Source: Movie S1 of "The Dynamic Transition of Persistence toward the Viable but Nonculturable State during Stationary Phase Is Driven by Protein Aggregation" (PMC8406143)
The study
The authors follow E. coli through stationary phase, measuring culturability, viability, antibiotic persistence and protein aggregation, and test the effect of the GTPase ObgE on these.

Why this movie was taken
To follow single cells over time with two readouts of protein aggregation. Exponential-phase E. coli carrying ibpA-msfGFP and overexpressing obgE (arabinose-inducible plasmid) were placed on an agarose pad of spent LB medium, chosen to limit the number of cell divisions. IbpA is a small chaperone that is expressed upon protein aggregation and localizes to aggregates; its msfGFP fusion (green) is used as a biosensor. Phase contrast is used to look for phase-bright structures inside cells. Three panels, not labelled; from their appearance: left, overlay; middle, IbpA-msfGFP; right, phase contrast. The printed clock runs from 00 to 24 hours over 97 frames, so about 15 min per frame if evenly spaced (interval not stated). Scale bar 2 µm.

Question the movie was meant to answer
Do the green signal and the phase-contrast appearance inside the cells change over time, and if so when, where and how do the two readouts relate?

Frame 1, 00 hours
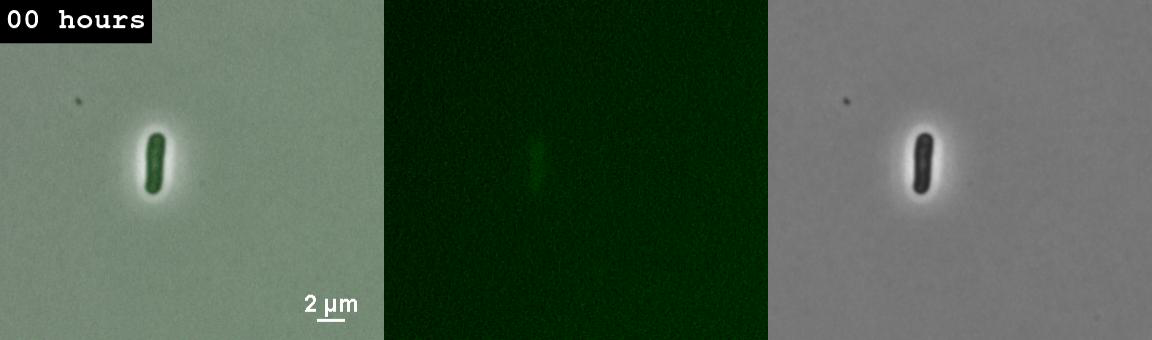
The system is a single *E. coli* cell whose protein quality control is about to be tested by starvation. In a growing cell, ATP-driven chaperones refold or degrade misfolded proteins, so few aggregates build up. When this capacity is exceeded, the heat-shock response raises IbpA, a small ATP-independent chaperone that coats aggregates and helps DnaK and ClpB dissolve them later. IbpA-msfGFP can therefore report twice: total signal tracks induction, and foci mark where aggregates sit. Phase contrast gives a label-free readout of local refractive index, and so of how densely material is packed. The cell also overexpresses ObgE, an essential GTPase linked in other work to ribosome assembly, ppGpp signalling and persistence. Spent medium should permit few divisions before nutrients run out, so individual cells can be followed into stationary phase.

At 00 hours the cell looks like an exponential-phase rod, about 4–5 µm long, with no clear division septum. IbpA-msfGFP is barely above background and spread along the cell without foci, so there is no sign of substantial aggregation yet, though small aggregates could escape detection. The cytoplasm is almost uniformly phase-dark; its slightly paler middle may reflect the nucleoid or optics, and no distinct phase-bright body is present.

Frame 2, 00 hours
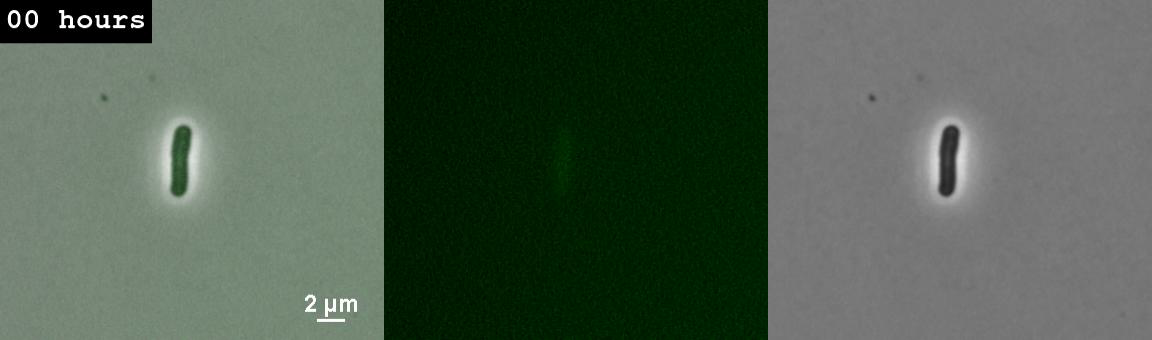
The cell is still growing: spent medium has not yet stopped biosynthesis, and the rod has lengthened from about 4.4 to 5.2 µm with little change in width. Such growth comes from inserting new peptidoglycan along the side wall, guided by MreB, while the cytoplasm expands to match. The clock still reads 00 hours, so the roughly 15–20% gain took less than an hour, and obgE overexpression has not blocked elongation at this point. A very shallow waist near mid-cell may be the start of FtsZ-driven constriction, but a slight bend in the rod could look the same.

Protein quality control appears to be keeping up. IbpA-msfGFP stays close to background and diffuse, without foci, and the cytoplasm remains phase-dark with no distinct bright body. Growth would also dilute the reporter, so the flat signal argues against strong IbpA induction but cannot exclude low-level synthesis or small aggregates.

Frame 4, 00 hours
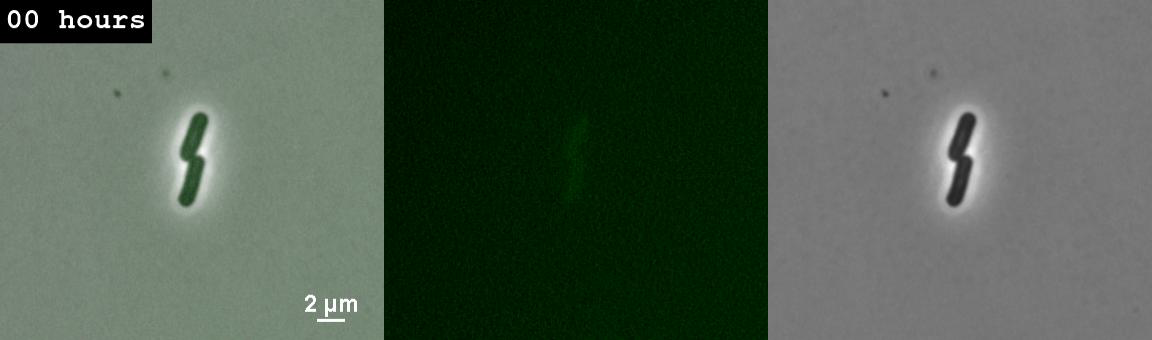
The cell has completed a division, so spent medium and obgE overexpression are not yet blocking the cell cycle. The shallow waist noted earlier was very probably early constriction: it deepened at mid-cell, and the two halves then separated into daughters of similar length, about 3.6–3.8 µm each. Underneath, the FtsZ-organised divisome would be building septal peptidoglycan, and amidases would then split the shared wall. Their new poles have now slipped past each other, which fits wall separation followed by continued elongation pushing the daughters against one another. Combined length rose from about 5.2 to more than 7 µm, so biomass is still being made quickly.

IbpA-msfGFP remains faint and diffuse in both daughters, with no focus at either old pole, where aggregates often collect in *E. coli*. Neither daughter therefore appears to have inherited a detectable aggregate. Both cytoplasms stay phase-dark; the slightly paler streak along their middles is probably nucleoid or optics rather than a dense body.

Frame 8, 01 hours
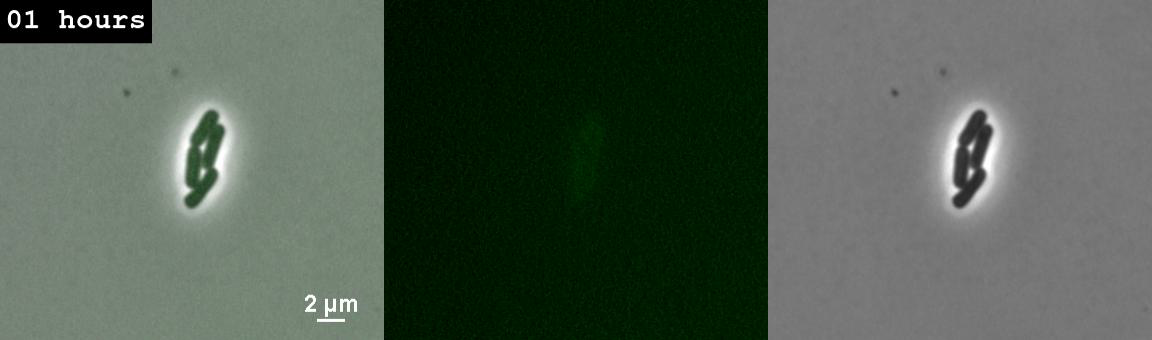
Both daughters have divided again, almost in step, so spent medium and obgE overexpression still allow cell-cycle progression. Each rod first constricted at mid-cell, and within about one frame interval both pairs were separated by clear gaps. This near-synchrony fits sisters of similar size reaching division together. The four granddaughters then lengthened from roughly 2.5–3 µm to 3–3.5 µm, bringing combined length from just over 7 to about 13 µm. They also buckled and slid into a compact side-by-side cluster, as expected when elongating rods push against neighbours while confined by agarose.

IbpA-msfGFP stays faint and diffuse, with no resolvable foci, and all four cytoplasms remain phase-dark. The two readouts therefore agree: no detectable aggregation in growing cells. Continued dilution could mask modest IbpA synthesis. The slightly paler midline seen in the daughters has become hard to discern, supporting nucleoid or optics over a persistent dense body.

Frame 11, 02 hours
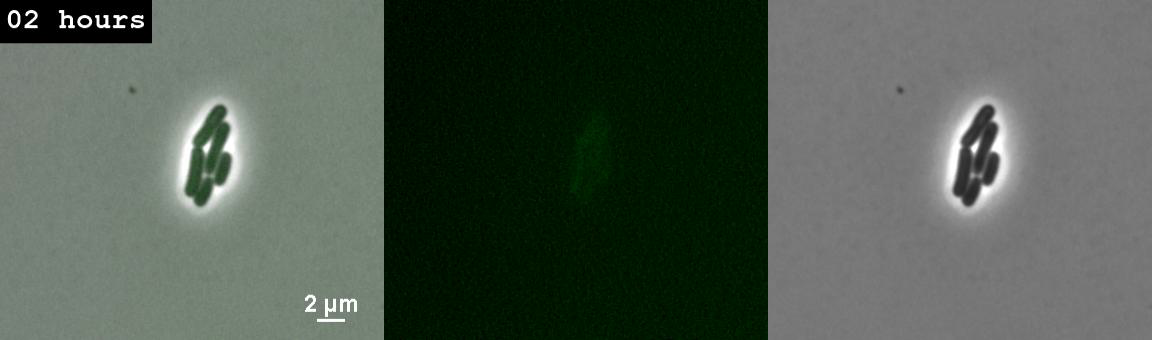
The microcolony is still growing, but apparently more slowly and no longer in step. Combined cell length rises only from about 13 to 15 µm over roughly 45 min, if frames are evenly spaced, a smaller proportional gain than before. That would fit nutrients in the spent pad becoming limiting; obgE overexpression could also contribute, but there is no control here.

Only one of the four cells divides. Its mid-cell waist deepens and the sisters separate, then one pivots to lie alongside its neighbour. The sisters are just 2.1–2.4 µm long, compared with 3.6–3.8 µm after the first division and 2.5–3 µm after the second. This is consistent with reductive division, in which cells approaching stationary phase finish committed divisions while adding less mass. The other three lengthen to about 3.5–3.8 µm without clear septation.

IbpA-msfGFP remains faint and diffuse, any brightening being too slight to count as induction, and the cytoplasm stays phase-dark. Early slowing therefore precedes detectable aggregation by either readout.

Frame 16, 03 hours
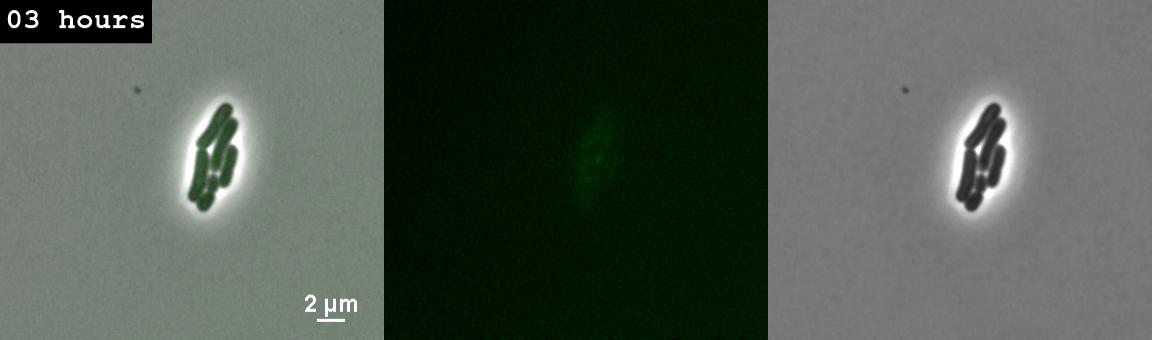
Growth is coming to a halt, yet one cell still divides at an unusually small size. Combined length rises only from about 15 to 17 µm over roughly 75 min, and almost all of that comes in the first half hour or so; by 03 hours the colony's area has levelled off, probably as the spent pad runs out of usable nutrients. One of the short sisters from the last division lengthens to about 2.7 µm, constricts near its middle and splits into daughters of only about 1.2–1.5 µm. Its sister reaches about 3 µm and the three longer cells about 3.8–4.1 µm without visible septation. Reductive division is therefore very uneven here: this cell's divisome probably completed a cycle already committed, while the longer cells may be delayed or held.

IbpA-msfGFP stays weak and mostly diffuse, its total having risen roughly in step with biomass since the start, which suggests steady basal synthesis rather than induction, though autofluorescence could contribute. A faint spot now stands out inside the central rod, a little under 1 µm from the pole that faces the smaller daughter. It could be a first aggregate, but it appears only at the end, so it must persist to count. All cytoplasms remain phase-dark, with no matching dense body.

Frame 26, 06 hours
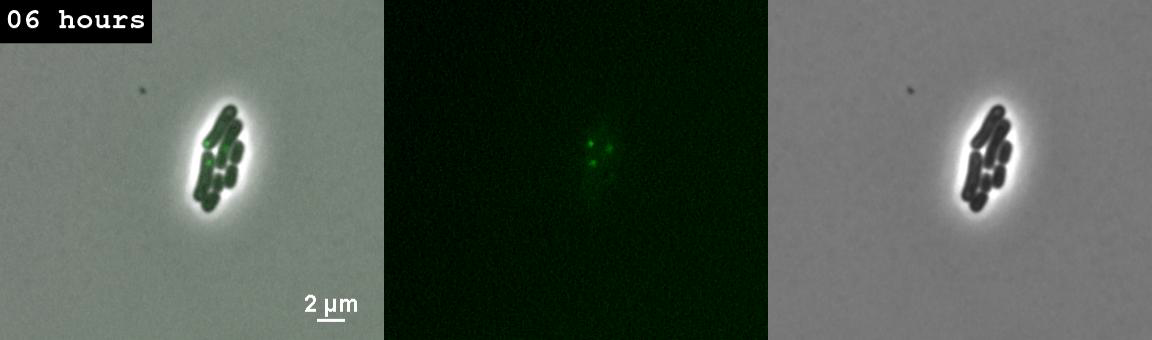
Protein quality control is now giving way in some cells as growth stops. IbpA-msfGFP gathers into weak spots after about 4 hours, and by 06 hours three foci have persisted and become two- to threefold brighter, one in each of the three longer rods, so the faint spot in the central rod at 03 hours was plausibly an early aggregate. The colony's total IbpA signal hardly changes meanwhile, so existing IbpA is probably being drawn onto aggregates rather than strongly induced.

The foci are mobile. The first rod's hops by roughly 0.8–0.9 µm between interior and pole until about 5 hours, then stays at the pole that abuts its neighbour; the neighbour's and central rod's foci keep shifting by up to about 1 µm. In other work IbpA-tagged aggregates diffuse passively and are hindered by the nucleoid, which leaves them at poles (PMC3636022); capture of the first focus would fit. These two rods are sisters, and the capturing pole was made when they separated, so inheritance at an old pole does not explain it.

The remaining short sister divides near 4 hours into daughters of about 1.7 µm, and the colony does not enlarge afterwards. Slower dilution and falling ATP probably favour aggregation. The four short cells, all descended from the central rod's sister, lack clear foci.

Phase contrast lags: cytoplasm at the foci stays dark. A faint pale patch at the first rod's old pole has no matching focus, so it remains unconfirmed.

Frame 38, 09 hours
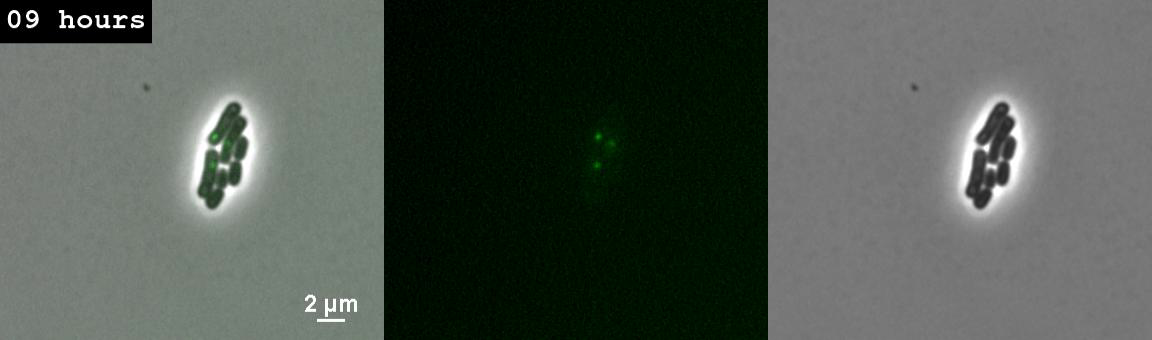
The cells have stopped growing, and their aggregates persist without expanding but are still mobile. No cell divides over roughly three hours, so dilution can no longer mask new IbpA. Even so, the same three longer rods each keep one IbpA-msfGFP focus, with no lasting brightening and no clear focus in the short cells. Induction is therefore probably modest, or limited by a low energy and amino acid supply.

The neighbour's and central rod's foci still roam over about 0.7–0.8 µm at first, and their excursions shrink to about 0.5 µm and then less as 09 hours approaches. Such irregular back-and-forth movement fits passive diffusion in a cytoplasm that is becoming more confining. The first rod's focus stays tied to its pole, shifting about 0.3 µm inward only as that pole itself recedes after about 8 hours. The facing poles of the two sister rods draw apart, and the three longer rods shorten by a few per cent, perhaps as starved cytoplasm shrinks or the rods tilt.

Phase contrast offers a hint of change. The pale patch at the first rod's far pole persists, and similar faint patches appear at other poles, including the neighbour's far pole. Most lack a focus; the first rod's focus-bearing pole also looks slightly paler. Slight density changes or pole optics remain possible, so none yet counts as a phase-bright aggregate.

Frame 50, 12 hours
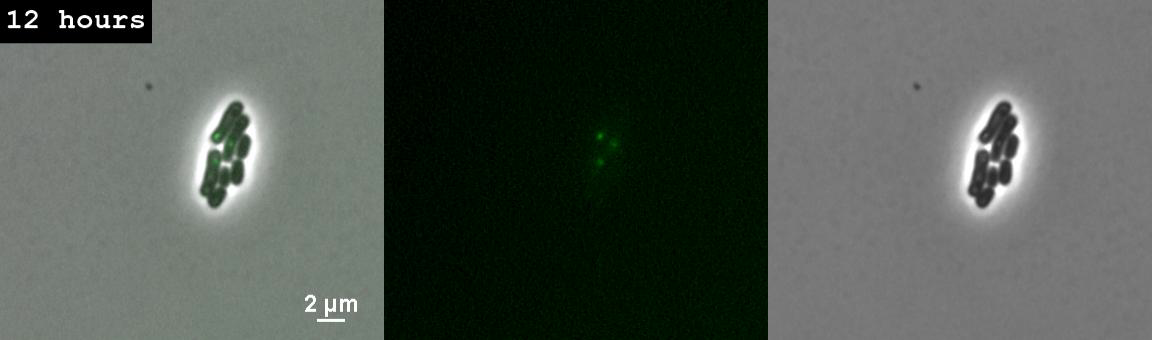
The aggregates in the starved cells have become nearly immobile, and may now be dense enough to register without a label. Shortly after 09 hours the neighbour's and central rod's IbpA-msfGFP foci stop roaming: their typical displacement between frames falls from about 0.2–0.4 µm to under 0.05 µm, while the first rod's focus stays at its pole. The two mobile foci settle at about the same time in separate cells, which suggests a change in the cytoplasm, perhaps loss of the metabolic agitation that other work links to its fluidity (PMC13707461), although larger or anchored aggregates would also move less. No cell divides. None of the foci brightens, so existing deposits are neither cleared nor visibly recruiting more reporter, as expected if ATP for DnaK/ClpB disaggregation is scarce.

Phase contrast changes as well. The first rod's focus-bearing pole now holds a more distinct pale spot, and another appears in the central rod at its focus; both are discernible from about 10–11 hours onward. This is the first suggestion that the two readouts coincide, with phase contrast lagging IbpA by hours, perhaps because protein must pack more tightly before refractive index rises visibly. The match is incomplete: the neighbour's focus has no clear bright body, while pale patches at its far pole and the first rod's far pole still lack foci. Pole optics, or other polar material such as glycogen, remain possible.

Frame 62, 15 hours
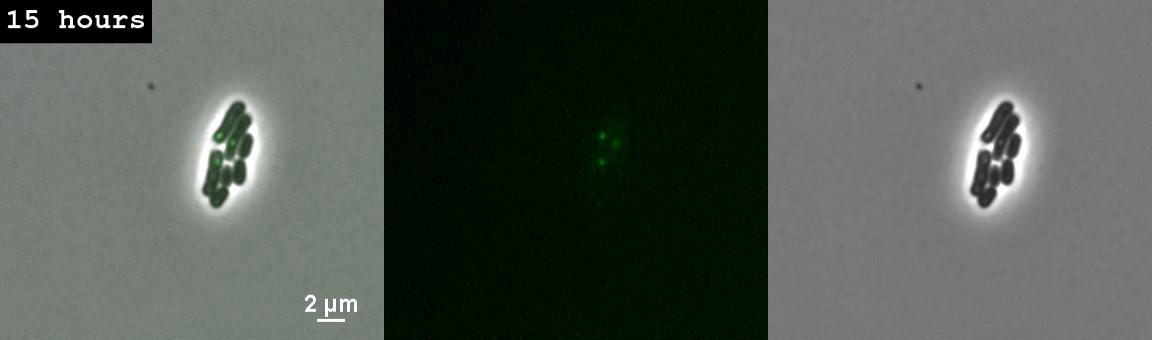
The aggregates in the arrested cells seem to be maturing in place: they become more conspicuous by refractive index without visibly recruiting more IbpA. No cell divides and the outlines hold over about three hours, while the same three longer rods each keep one IbpA-msfGFP focus of similar brightness that barely moves.

Phase contrast does change, gradually. The pale spots at the first rod's focus-bearing pole and in the central rod become sharper. The neighbour, whose focus had no clear counterpart at 12 hours, now shows a pale patch near its focus, most discernible from about 13 hours. All three foci therefore now have a likely phase-bright partner, strengthening the case that the signals mark the same deposits. Probably more protein is condensing, or existing protein is packing tighter, with little new IbpA made in starved cells; slight refocusing could add contrast.

The match remains one-sided: pale spots in the neighbour's middle and far pole lack clear foci. They could be IbpA-poor dense material or optics. The short cells show no distinct focus or bright body.

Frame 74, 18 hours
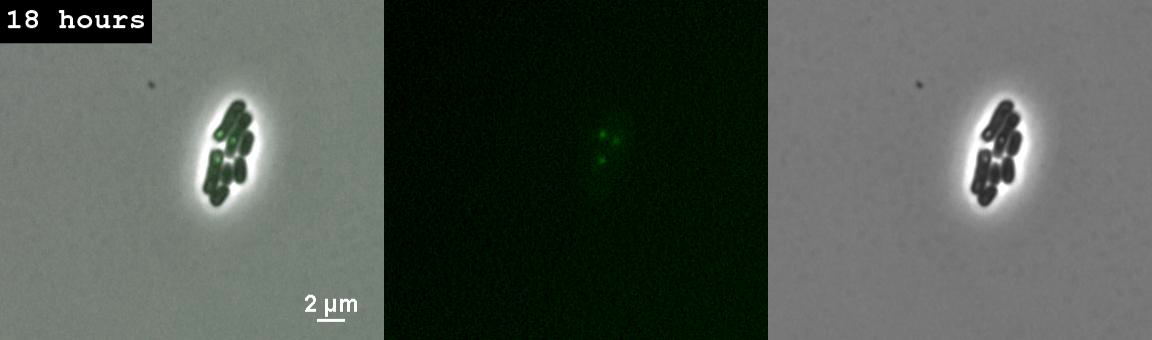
The arrested cells continue the slow maturation of their aggregates, and the dense deposits change while IbpA recruitment does not. No cell divides, and the rods keep their places, though the central rod goes on shortening by a few per cent. In the central rod, the phase-bright spot becomes a sharper, more distinct point. The neighbour's patch near its focus-bearing pole, only diffuse at 15 hours, also stands out clearly better by 17–18 hours, and the first rod's polar spot persists and gains a little contrast. Each still coincides with an IbpA-msfGFP focus, so the pairing in all three rods is now more secure.

The foci do not brighten in any of the three rods, and none dims by more than the frame-to-frame scatter. Rising refractive contrast without more IbpA fits tighter packing, or addition of protein that IbpA does not coat. Their near-immobility suggests confinement by crowded cytoplasm and nucleoid.

The neighbour's mid-cell and far-pole patches remain without clear foci and are, if anything, fading, and the short cells still lack a convincing aggregate by either readout.

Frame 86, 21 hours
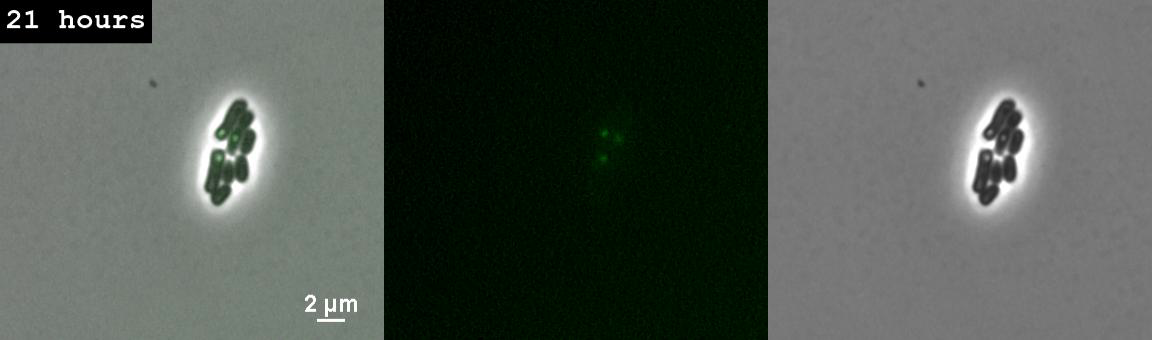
The starved cells hold their aggregates in a stable state, with no sign of clearance or of renewed growth. No cell divides, and the same three longer rods each keep one IbpA-msfGFP focus paired with a phase-bright spot that does not migrate. The neighbour's spot changes most, gaining roughly a third in contrast and becoming more compact, while those in the first and central rods sharpen only modestly. This fits slow, local compaction approaching a plateau.

The IbpA foci look slightly dimmer in all three rods, by about 10–15%, and the diffuse signal in the focus-free short cells falls by a similar fraction. Because the dense bodies remain, this does not suggest dissolution; bleaching or slow loss of reporter throughout the cells is likelier than IbpA leaving the aggregates.

The longer rods do not quite hold their outlines. Since 06 hours the first rod and its neighbour have lost about a tenth of their visible length and the central rod nearly a fifth. Starved E. coli often retract the inner membrane as cytoplasm loses water and volume (PMC12706056), which could explain this, but tilting out of the focal plane would look similar.

The neighbour's mid-cell and far-pole patches, which never had clear foci, are fainter, making optics or diffuse density differences likelier than stable IbpA-poor aggregates. The short cells still show no convincing aggregate.

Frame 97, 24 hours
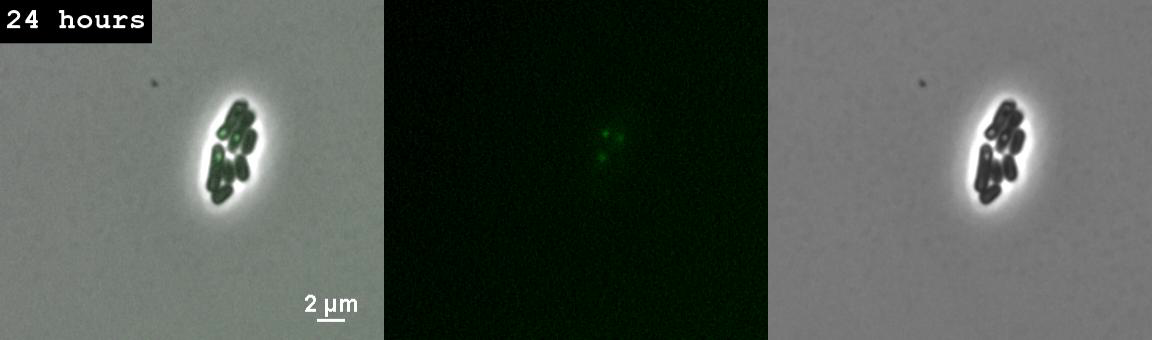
The arrested cells end the movie still holding their aggregates, with neither clearance nor renewed division. IbpA-msfGFP foci remain in the same three longer rods, weak but no brighter, and each still coincides with a phase-bright spot. The short cells show no convincing aggregate.

The neighbour changes most. Soon after 21 hours its focus-bearing pole extends roughly 0.3–0.4 µm toward the first rod within one frame, then holds. Its far pole and its focus stay where they were, so the rod did not slide; it regained most of the visible length lost since 06 hours. The short cell touching its far pole also swings gradually, with a noticeable turn at that moment. A single step like this is unlike growth and fits a rod settling flat after tilting, or a receded pole refilling; these frames cannot separate the two. The dense spot, now farther inside the tip, looks smaller and slightly fainter, so the compaction inferred at 21 hours is partly confounded by this change in geometry.

Across the movie, IbpA foci appear as growth ceases, around 4–6 hours, stop roaming just after 09 hours, and phase-bright bodies become discernible at those sites from about 10–13 hours. This supports early aggregation followed by confinement and slow densification. ObgE's contribution cannot be judged from this colony alone, nor can dormancy, because regrowth was not tested.

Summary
*E. coli* keeps misfolded proteins in check with ATP-driven chaperones. IbpA binds what escapes, so IbpA-msfGFP marks aggregates, while phase contrast reports how densely material is packed.

At 00–01 hours, one growing cell became four, with faint, diffuse IbpA and dark cytoplasm. From 02 hours growth slowed and by 03–04 hours it had stopped, probably because the spent pad ran short of nutrients. Uneven, reductive divisions gave seven cells, the last dividing near 4 hours.

As growth ceased, IbpA gathered into foci: a doubtful spot at 03 hours, weak foci after about 4 hours, and one persistent focus in each of three longer rods by 06 hours. Total IbpA signal hardly rose meanwhile, so existing IbpA was probably redistributed. One focus was held at a pole from about 5 hours; the other two roamed, over up to about 1 µm, until about 09 hours, then became nearly immobile. None brightened lastingly afterwards.

From about 10–11 hours, phase-bright spots became discernible at two foci, and at the third from about 13 hours. They gained contrast until about 21 hours. All three pairs remained at 24 hours, without clearance or regrowth.

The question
Yes, both readouts change, and in this colony they do so in sequence. IbpA-msfGFP goes from diffuse (00 and 01 hours) to three foci (06 hours), while the cytoplasm at those sites is still dark. By 15 hours each focus has a likely phase-bright partner, and the pairs persist at 24 hours. The foci lie near cell ends or within the rod, not in the short cells.

The movie answers when and where fairly clearly, but how the readouts relate only partly. The lag could reflect densification, or simply lower sensitivity of phase contrast; while a focus still roams, a weak bright body would also be harder to recognise. Some pale patches lacked foci, the neighbour's late change is confounded by its changed geometry, and only three cells contribute. ObgE's effect and dormancy are untested.

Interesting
1. Only longer rods carry foci; the four short cells have none. All four descend from one cell, the central rod's sister, so this is a single lineage rather than four independent cases. That lineage may have escaped aggregation by chance, or larger cells may hold more aggregation-prone protein. Confidence is low. Test: track lineages and pole age in many colonies, relating focus presence to cell size and ancestry.

2. Two foci in separate cells roam until about 09 hours and then settle nearly together, roughly five hours after growth stopped and about when the first phase-bright spots appear. A cytoplasm becoming less fluid, aggregate growth or nucleoid exclusion could each confine them. Confidence is high for the arrest, low for the cause. Test: fast tracking with a nucleoid stain and inert particles of known size, with and without an energy supply.

3. Phase-bright spots sharpen while IbpA foci slowly dim, losing roughly a quarter to two fifths between about 07 and 24 hours. Diffuse signal in the focus-free cells mostly fades by a similar fraction, so the dimming is probably bleaching or general loss of reporter. Deposits may compact, or add protein that IbpA does not coat. Confidence is high for the divergence, low for the mechanism. Test: quantitative phase imaging with bleaching controls, FRAP of IbpA, and a labelled aggregating client protein.

